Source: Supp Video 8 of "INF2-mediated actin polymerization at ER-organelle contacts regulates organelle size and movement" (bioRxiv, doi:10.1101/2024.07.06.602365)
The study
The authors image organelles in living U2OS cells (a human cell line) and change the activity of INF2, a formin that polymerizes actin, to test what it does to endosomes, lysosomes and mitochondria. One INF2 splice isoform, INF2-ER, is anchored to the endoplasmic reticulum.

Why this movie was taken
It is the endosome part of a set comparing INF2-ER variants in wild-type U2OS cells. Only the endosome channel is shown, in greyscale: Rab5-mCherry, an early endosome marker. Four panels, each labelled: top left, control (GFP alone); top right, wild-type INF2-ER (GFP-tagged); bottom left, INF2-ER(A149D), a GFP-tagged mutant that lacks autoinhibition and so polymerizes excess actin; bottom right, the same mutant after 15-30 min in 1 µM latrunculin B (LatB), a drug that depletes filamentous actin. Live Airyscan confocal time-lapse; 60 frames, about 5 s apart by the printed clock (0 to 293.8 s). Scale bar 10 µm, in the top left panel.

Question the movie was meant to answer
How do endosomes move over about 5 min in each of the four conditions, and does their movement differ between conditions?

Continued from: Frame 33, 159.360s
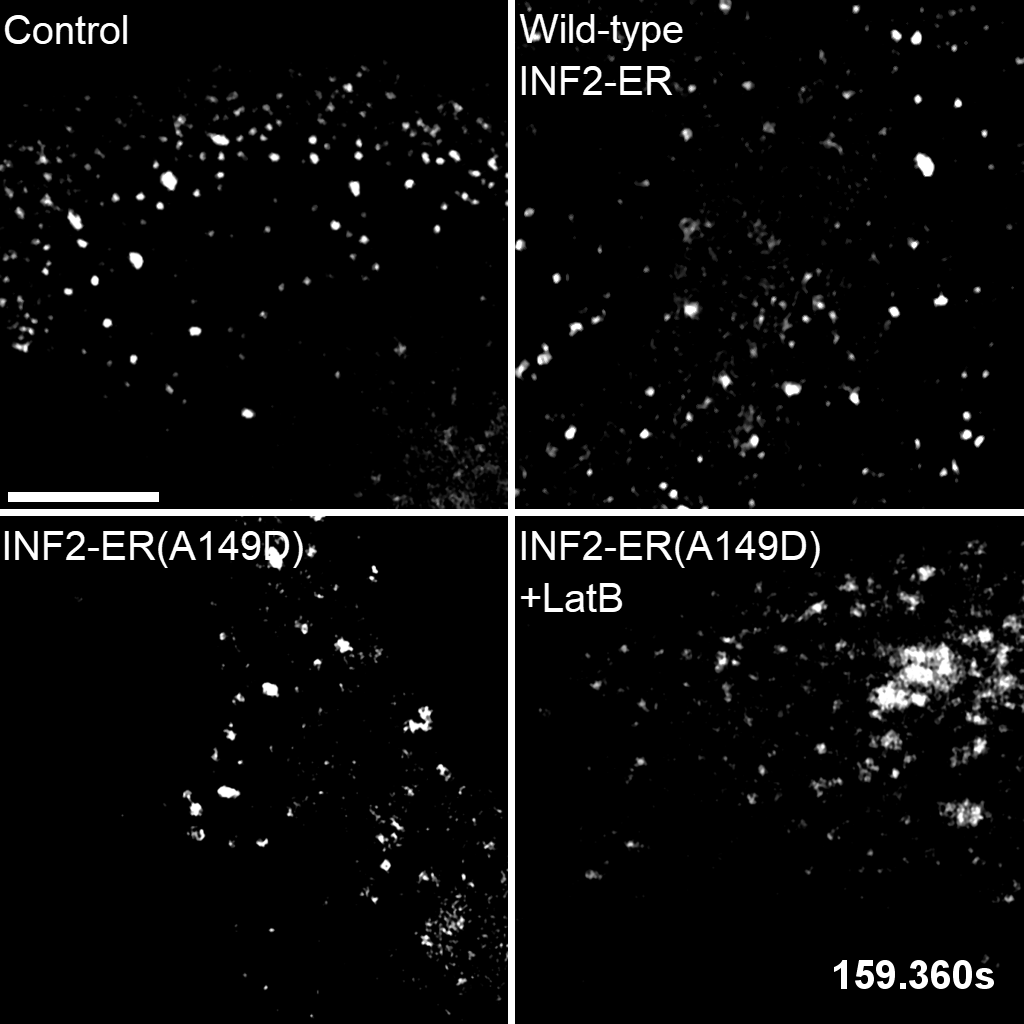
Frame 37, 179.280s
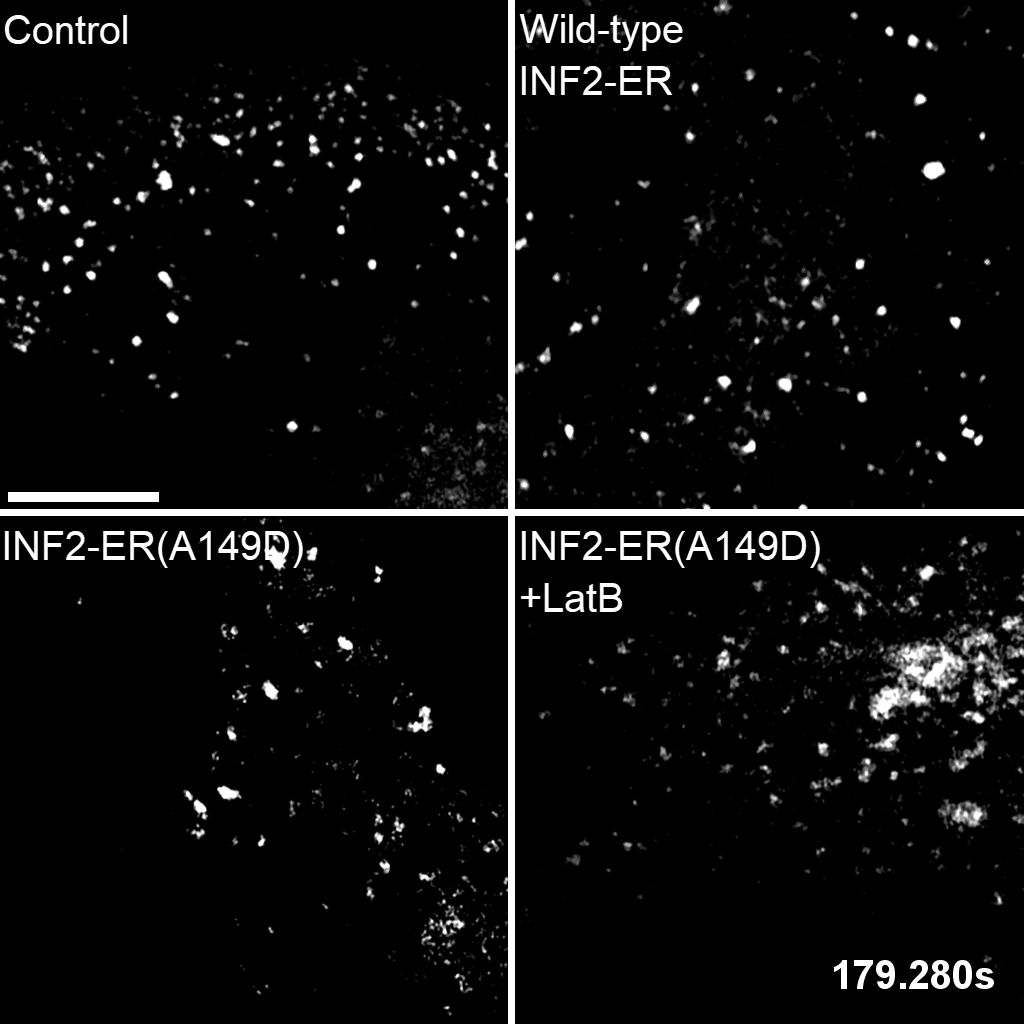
Inward transport dominates in the control cell. A large endosome waits about 5 s, moves roughly 2 µm deeper in one interval, then parks. The deepest endosome covers about 1.5 µm over 15 s, then about 1.7 µm in the last 5 s, toward the central Rab5 haze, consistent with dynein engaging intermittently.

With wild-type INF2-ER, one endosome apparently runs about 2.4 µm in 5 s, then slips back over 1 µm. Another briefly trails a curved extension about 1.5 µm long near 169 s, perhaps a sorting tubule, though fission is not resolved. The probably fused endosome remains one body.

In the INF2-ER(A149D) cell, large endosomes still make no runs; two of the leftmost trio stay in contact, a strictly local arrangement.

With LatB, the main cluster's dense core opens into a ring for about 10 s, then becomes an irregular, looser mass in place. A small peripheral cluster shifts back and forth in steps of 1.4-2.3 µm and dims, so some clusters move repeatedly while the largest does not.

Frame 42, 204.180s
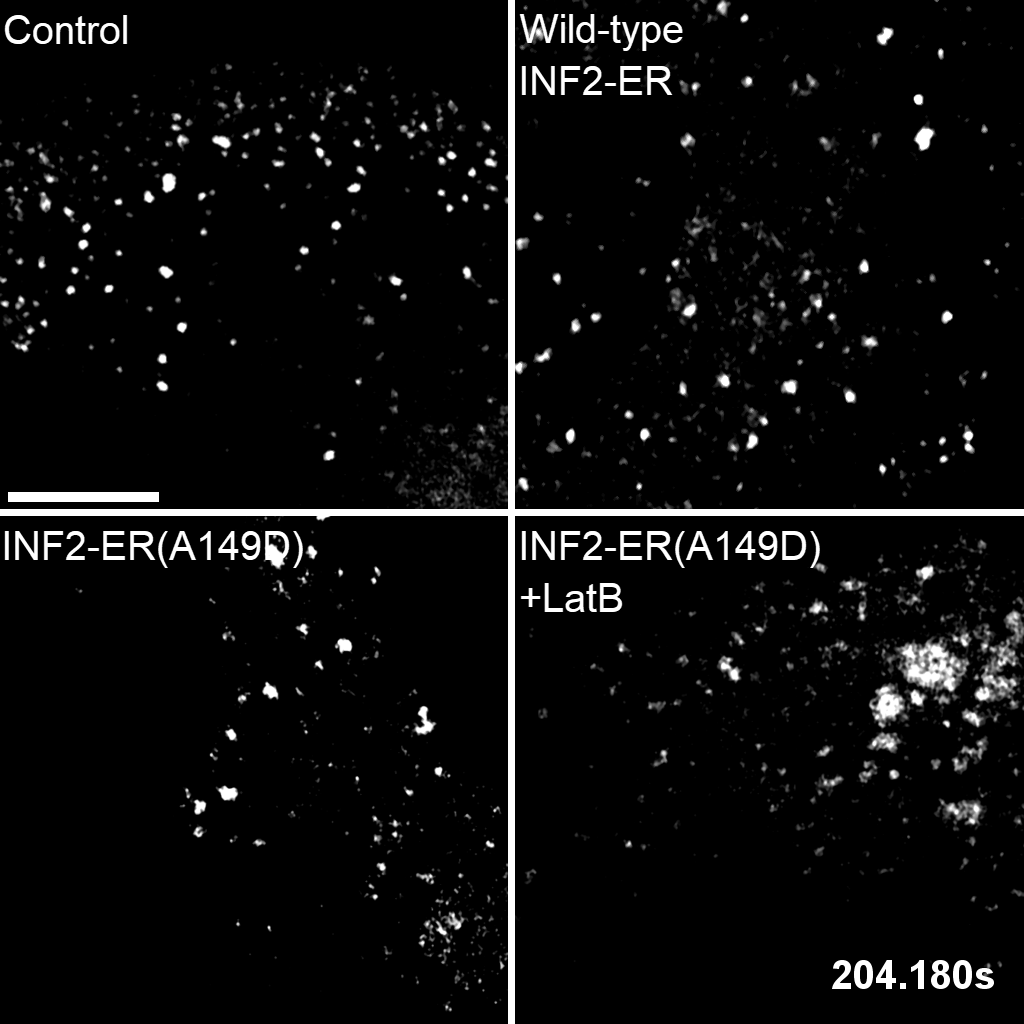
Microtubule motors probably keep moving control endosomes inward: the deepest one first slips back about 1.2 µm over 10 s, then travels about 4.3 µm toward the central Rab5 haze in the last 15 s, while another ends about 1.9 µm deeper. Reversal followed by a long inward run fits opposing motors with dynein prevailing.

In the wild-type INF2-ER cell, the probably fused endosome leaves its pause and travels about 2.2 µm, fastest between 194 and 199 s, still as one body. Two endosomes about 1.5 µm apart come into contact by 194 s and form a two-lobed body, probably by tethering, with fusion possible. Elsewhere, an endosome apparently jumps about 2.7 µm in one interval, then stalls, if it is the same organelle.

With INF2-ER(A149D), large endosomes again stay within a few tenths of a micron, even as the hooked group changes outline. That prolonged confinement still favours restraint.

With LatB, a small peripheral cluster apparently makes a clear run: it stretches at 194 s, then travels outward, covering about 2.7 µm between 199 and 204 s and ending about 4 µm from where it was at 189 s. It dims on the way, so identity is likely rather than certain. The group beside the main cluster rounds up and separates again with almost no displacement, suggesting weak contacts rather than transport.

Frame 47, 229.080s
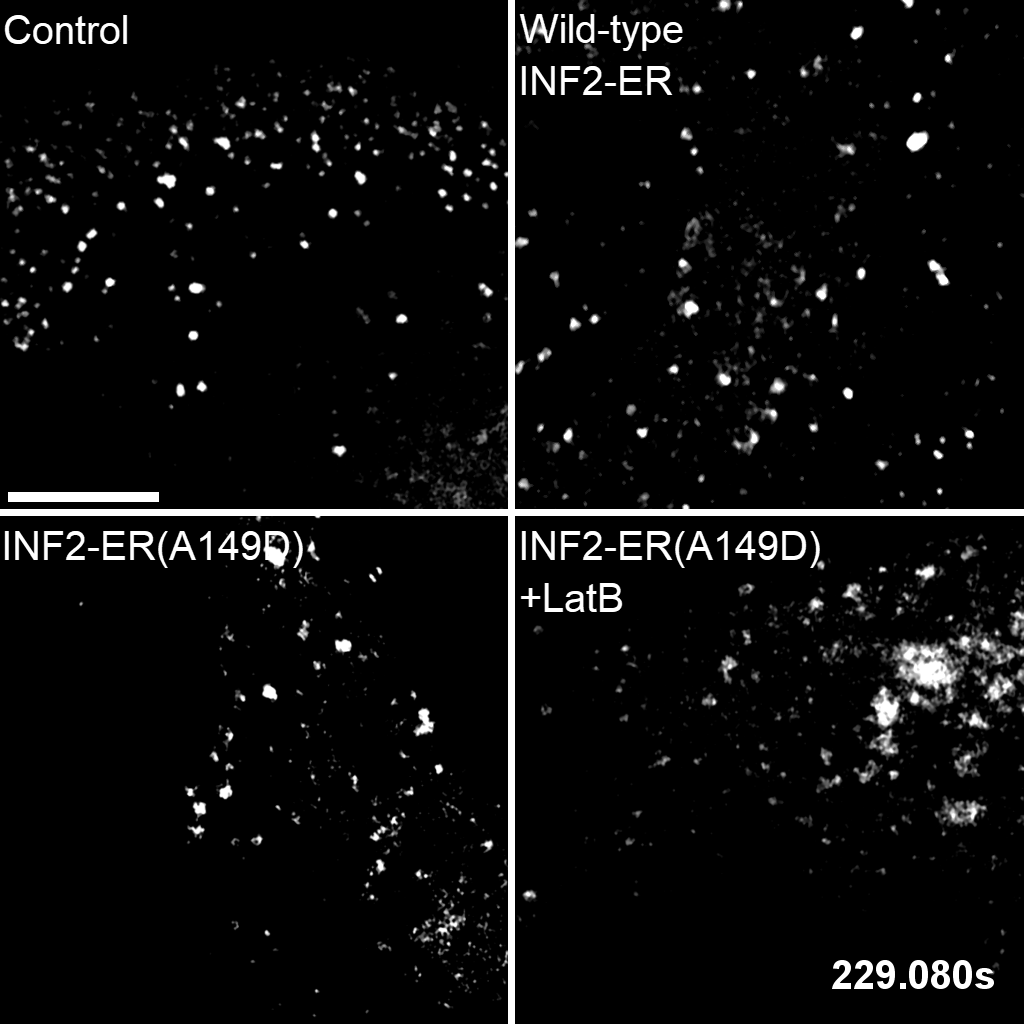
Motor-driven runs probably bring endosomes together in the wild-type INF2-ER cell. One waits 5 s and runs about 2.4 µm; on arrival its Rab5 area almost doubles, and it then lengthens into a two-lobed structure, so it has probably met a partner that was partly out of focus, although stretching could add to the length. Another covers about 2.3 µm in the first 5 s and stops about 2 µm short of a stationary endosome. It is gone by 214 s, but the stationary one does not grow, so the mover more likely left the focal plane than fused. The large, probably fused endosome pauses but stays intact.

Inward transport continues in the control cell: one endosome moves about 2.3 µm in 10 s and parks, while another jitters for 15 s before ending about 2 µm away beside a paused neighbour. The deepest endosome now only shuttles by about 1 µm.

With INF2-ER(A149D), large endosomes still make no runs; one smaller member dims in place.

With LatB, the small peripheral cluster moves about 1.5 µm farther out by 209 s, then parks and compacts, completing a stop-and-go trip. The main cluster's core becomes denser and the adjacent group elongates, both without travelling.

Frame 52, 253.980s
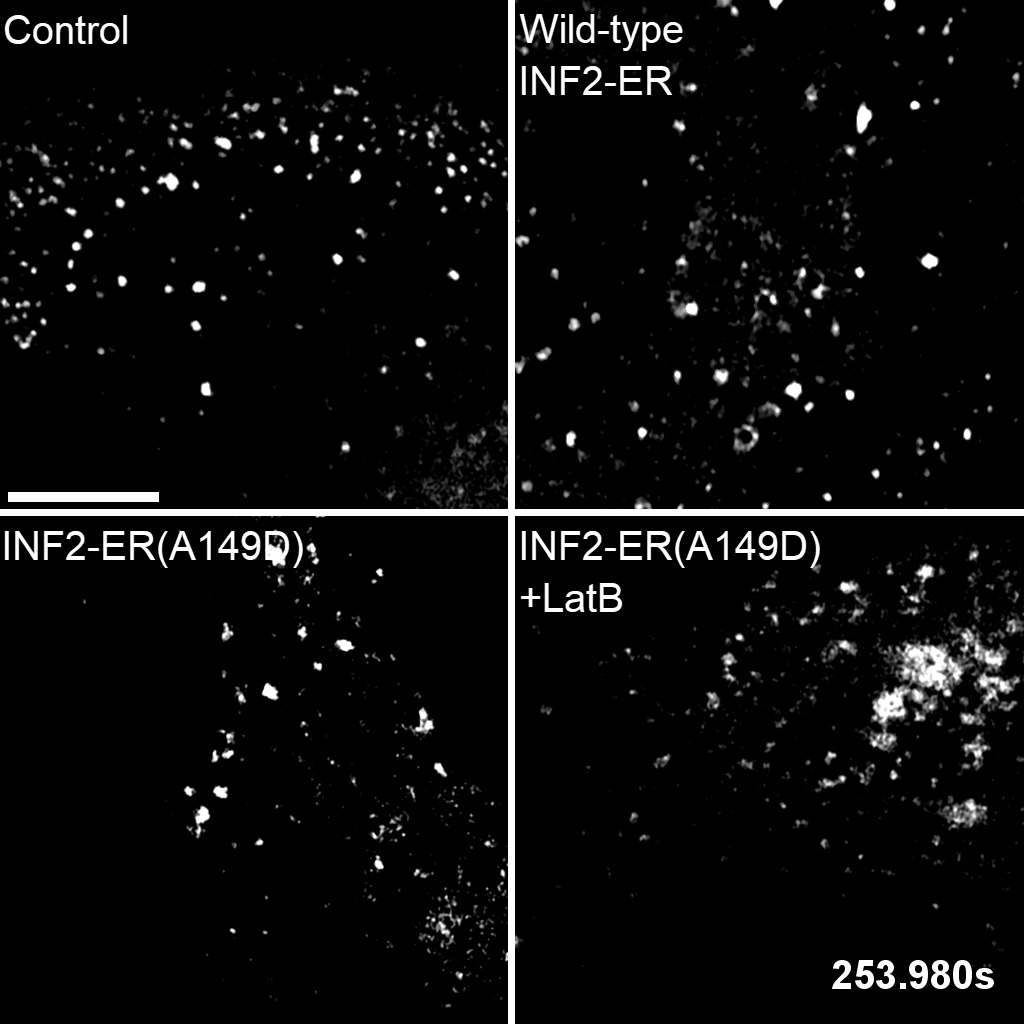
Motors in the wild-type INF2-ER cell move the large, probably fused endosome again: it creeps for about 10 s, covers roughly 2.3 µm between 239 and 244 s while elongating, then pauses and reorients without splitting. The two-lobed structure rounds into one body by 239 s and stays compact, favouring completed fusion or relaxation of a stretched endosome. Elsewhere, a Rab5 structure that has looked hollow on and off since about 60 s closes into a complete ring about 1.5 µm across by 254 s. It is perhaps an enlarged endosome now centred in focus as a bright neighbour on its rim fades, or a circle of small ones.

In the control cell, the deep pair about 1.4 µm apart becomes one body by 239 s and remains so, again probably fusion or tight tethering, while another endosome ends about 2 µm deeper.

With INF2-ER(A149D), large endosomes still make no runs; the lower two of the leftmost trio only press together, so contact occurs between near neighbours.

With LatB, the main cluster loosens and its adjacent group compacts, both in place. The small peripheral cluster stays parked until 239 s and is gone by 244 s, through dispersal, loss of focus or leaving the imaged region, whose border it had nearly reached.

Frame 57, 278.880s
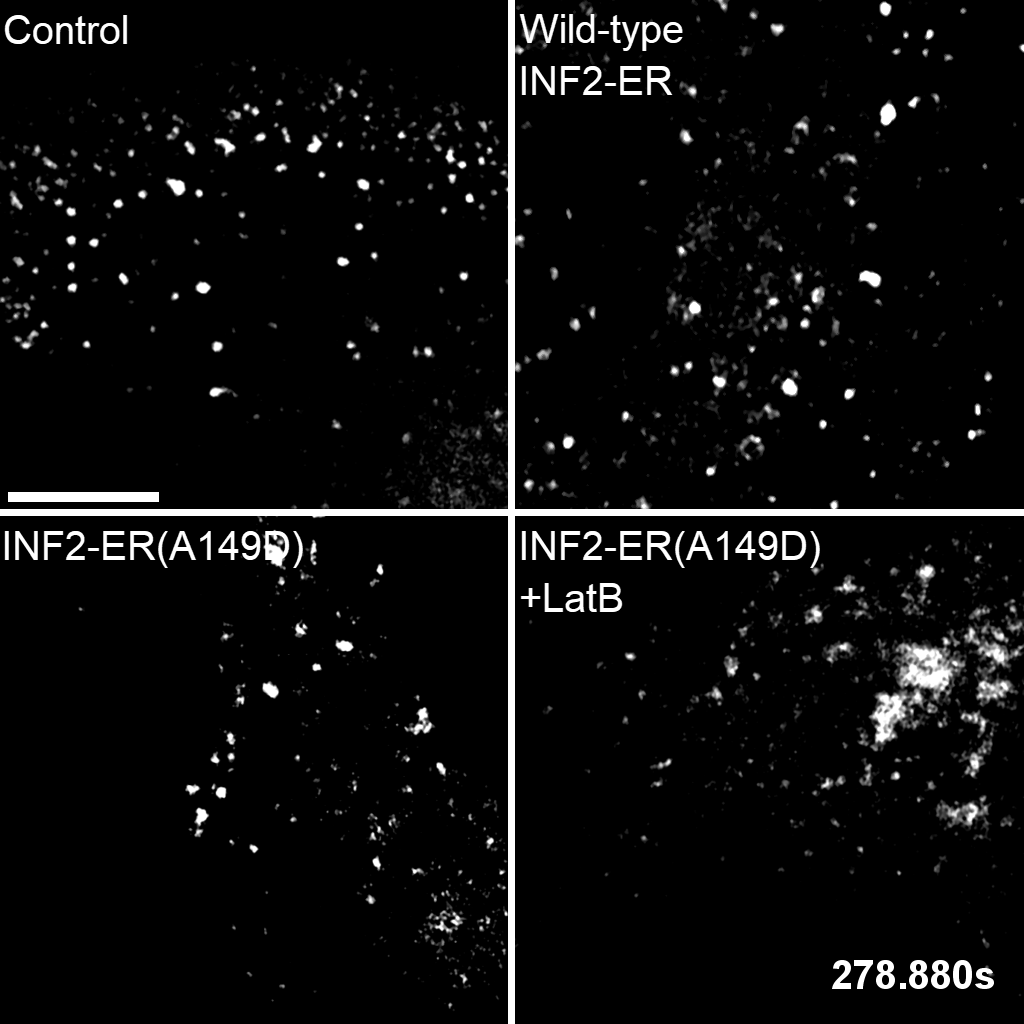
Motors in the wild-type INF2-ER cell deliver one endosome to another. A large endosome sits almost still for 10 s, then covers about 4 µm between 264 and 269 s, roughly 0.8 µm/s, ending where a smaller, stationary endosome had been. Afterwards only one lobed, elongated body remains, with about the Rab5 area of the two combined, so docking or fusion is likely. The earlier, probably fused endosome instead creeps about 1.6 µm over the whole interval, perhaps with weaker motor engagement. The ring shifts slightly while keeping its hollow form, favouring one enlarged endosome over a chance circle of puncta.

In the control cell, one endosome works its way about 3 µm deeper by 269 s, then slips back more than 1 µm, so opposing motors still compete. Another, nearly parked, extends a thin tail in the last 5 s, perhaps a tubule or a membrane under motor tension.

With INF2-ER(A149D), large endosomes still make no runs; one near the upper cell margin dims in place, through Rab5 loss or loss of focus.

With LatB, the group beside the main cluster lengthens and joins a smaller neighbour below it: another local rearrangement without long-range transport.

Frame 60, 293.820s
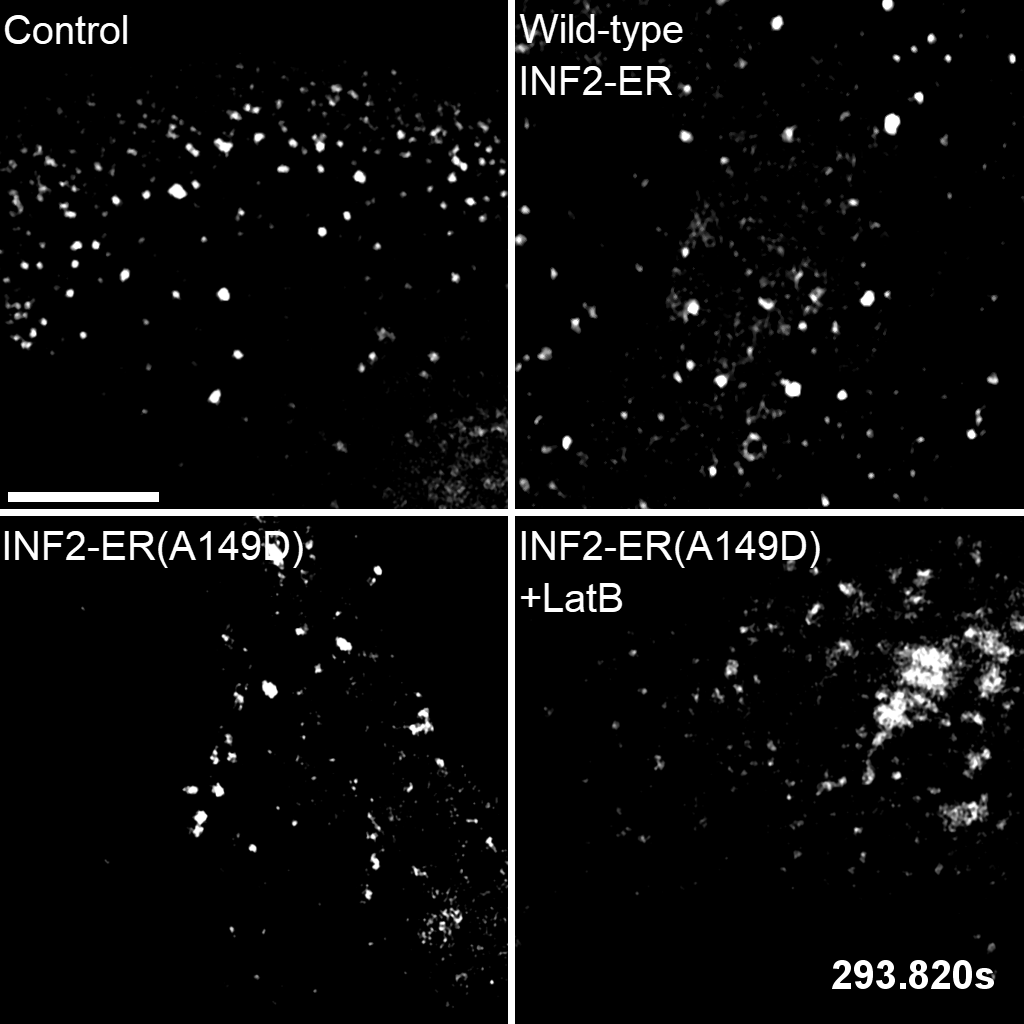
Motors keep control endosomes moving to the end. Two large interior ones shift about 1.2 µm deeper, nearly in parallel, between 279 and 284 s, and one goes about 0.6 µm farther by 289 s; another apparently ends about 2.4 µm closer to the edge. The thin tail is gone by 284 s, so it was transient.

In the wild-type INF2-ER cell, the lobed body from the last encounter creeps about 1.4 µm, still curved at 289 s, and becomes compact by 294 s. Compaction fits fusion, but its Rab5 area falls by about a third in those last 10 s, so a part may have detached or left focus. The ring stays hollow, again favouring one enlarged endosome.

With INF2-ER(A149D), the large endosomes finish within about 1 µm of where they began; five minutes without a clear run best fits restraint by excess actin, though impaired motor engagement remains possible.

With LatB, the group beside the main cluster draws up against it, leaving a thin strand of Rab5 membrane or aligned puncta below. Smaller endosomes and clusters regained some mobility, but clustering persists, so rescue here is partial. One cell per condition limits all these comparisons.

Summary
Early endosomes travel when microtubule motors pull them, and actin around them can help or hinder. In the control cell, many interior endosomes alternated pauses with runs, often inward, with some reversals. One apparently covered 4.2 µm in 5 s before 95 s. In other cells, dynein drives most long inward runs of Rab5 endosomes (PMC3167862). Wild-type INF2-ER left this stop-and-go transport intact. Its runs brought partners together: two endosomes became one body by about 105 s, and another encounter followed a 4 µm run at 264-269 s.

In the INF2-ER(A149D) cell, large endosomes made no clear run from 0 to 294 s and ended within about 1 µm of their starts, although several changed outline or touched near neighbours. Excess ER-linked actin is probably restraining them.

After LatB, Rab5 membranes formed ragged clusters. The largest stayed put, loosening and condensing, but a small peripheral cluster jumped back and forth by 1.5-2 µm and apparently ran about 5 µm outward between 189 and 209 s. Removing filaments therefore probably frees some endosomes to move without restoring normal organization.

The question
The movie answers this largely. A midsize endosome's site was still occupied (within 0.5 µm) 30 s later in about 60% of cases in the control cell and 66% with wild-type INF2-ER, so the two move alike overall. With INF2-ER(A149D) the figure is about 92%, the clearest difference. With LatB it returns to about 60% for midsize structures, but stays higher, at about 73%, for the largest ones, so rescue is real but uneven. The paper's lysosome version of this comparison (Supp Video 9) shows the same order, with LatB returning to control values. Each condition is one cell region, so cell-to-cell variation remains. Actin and microtubules are not shown, so restraint by actin is inferred.

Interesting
1. In the control cell, endosomes near the edge barely moved while interior ones ran: about 84% of midsize sites were still occupied after 30 s near the edge, against 36% in the interior. Cortical actin may hold newly formed endosomes before they engage motors. The difference is clear, its cause a guess. Track motility against edge distance, with actin and microtubules labelled, with and without LatB.

2. A Rab5 ring about 1.5 µm across in the wild-type INF2-ER cell looked hollow on and off from about 60 s and was complete from 254 to 294 s; another hollow structure moved about 3 µm in one piece at 55-75 s. They may be endosomes enlarged by fusion, since probable fusions occurred in this cell, but Rab5 overexpression could also enlarge them. Confidence is moderate that each is one organelle, low on origin. Similar rings are common in the INF2-ER knockout cell of Supp Video 4. Image endogenous Rab5 with a lumenal cargo, in z-stacks, across many cells.

3. LatB alone may not explain the clumps: in Supp Video 7, endosomes in a cell given LatB without the mutant stay dispersed, though at a lower dose for longer (200 nM, 60-90 min). Here the group beside the main cluster separated and rejoined repeatedly (134-159 s, 204 s, 294 s), so clusters may be tethered endosomes gathered while excess actin was present, or a feature of this cell. Confidence is moderate on reversibility, low on mechanism. Image the same A149D cell before and after 1 µM LatB, wash the drug out, and use electron microscopy to distinguish clustered vesicles from continuous membrane.

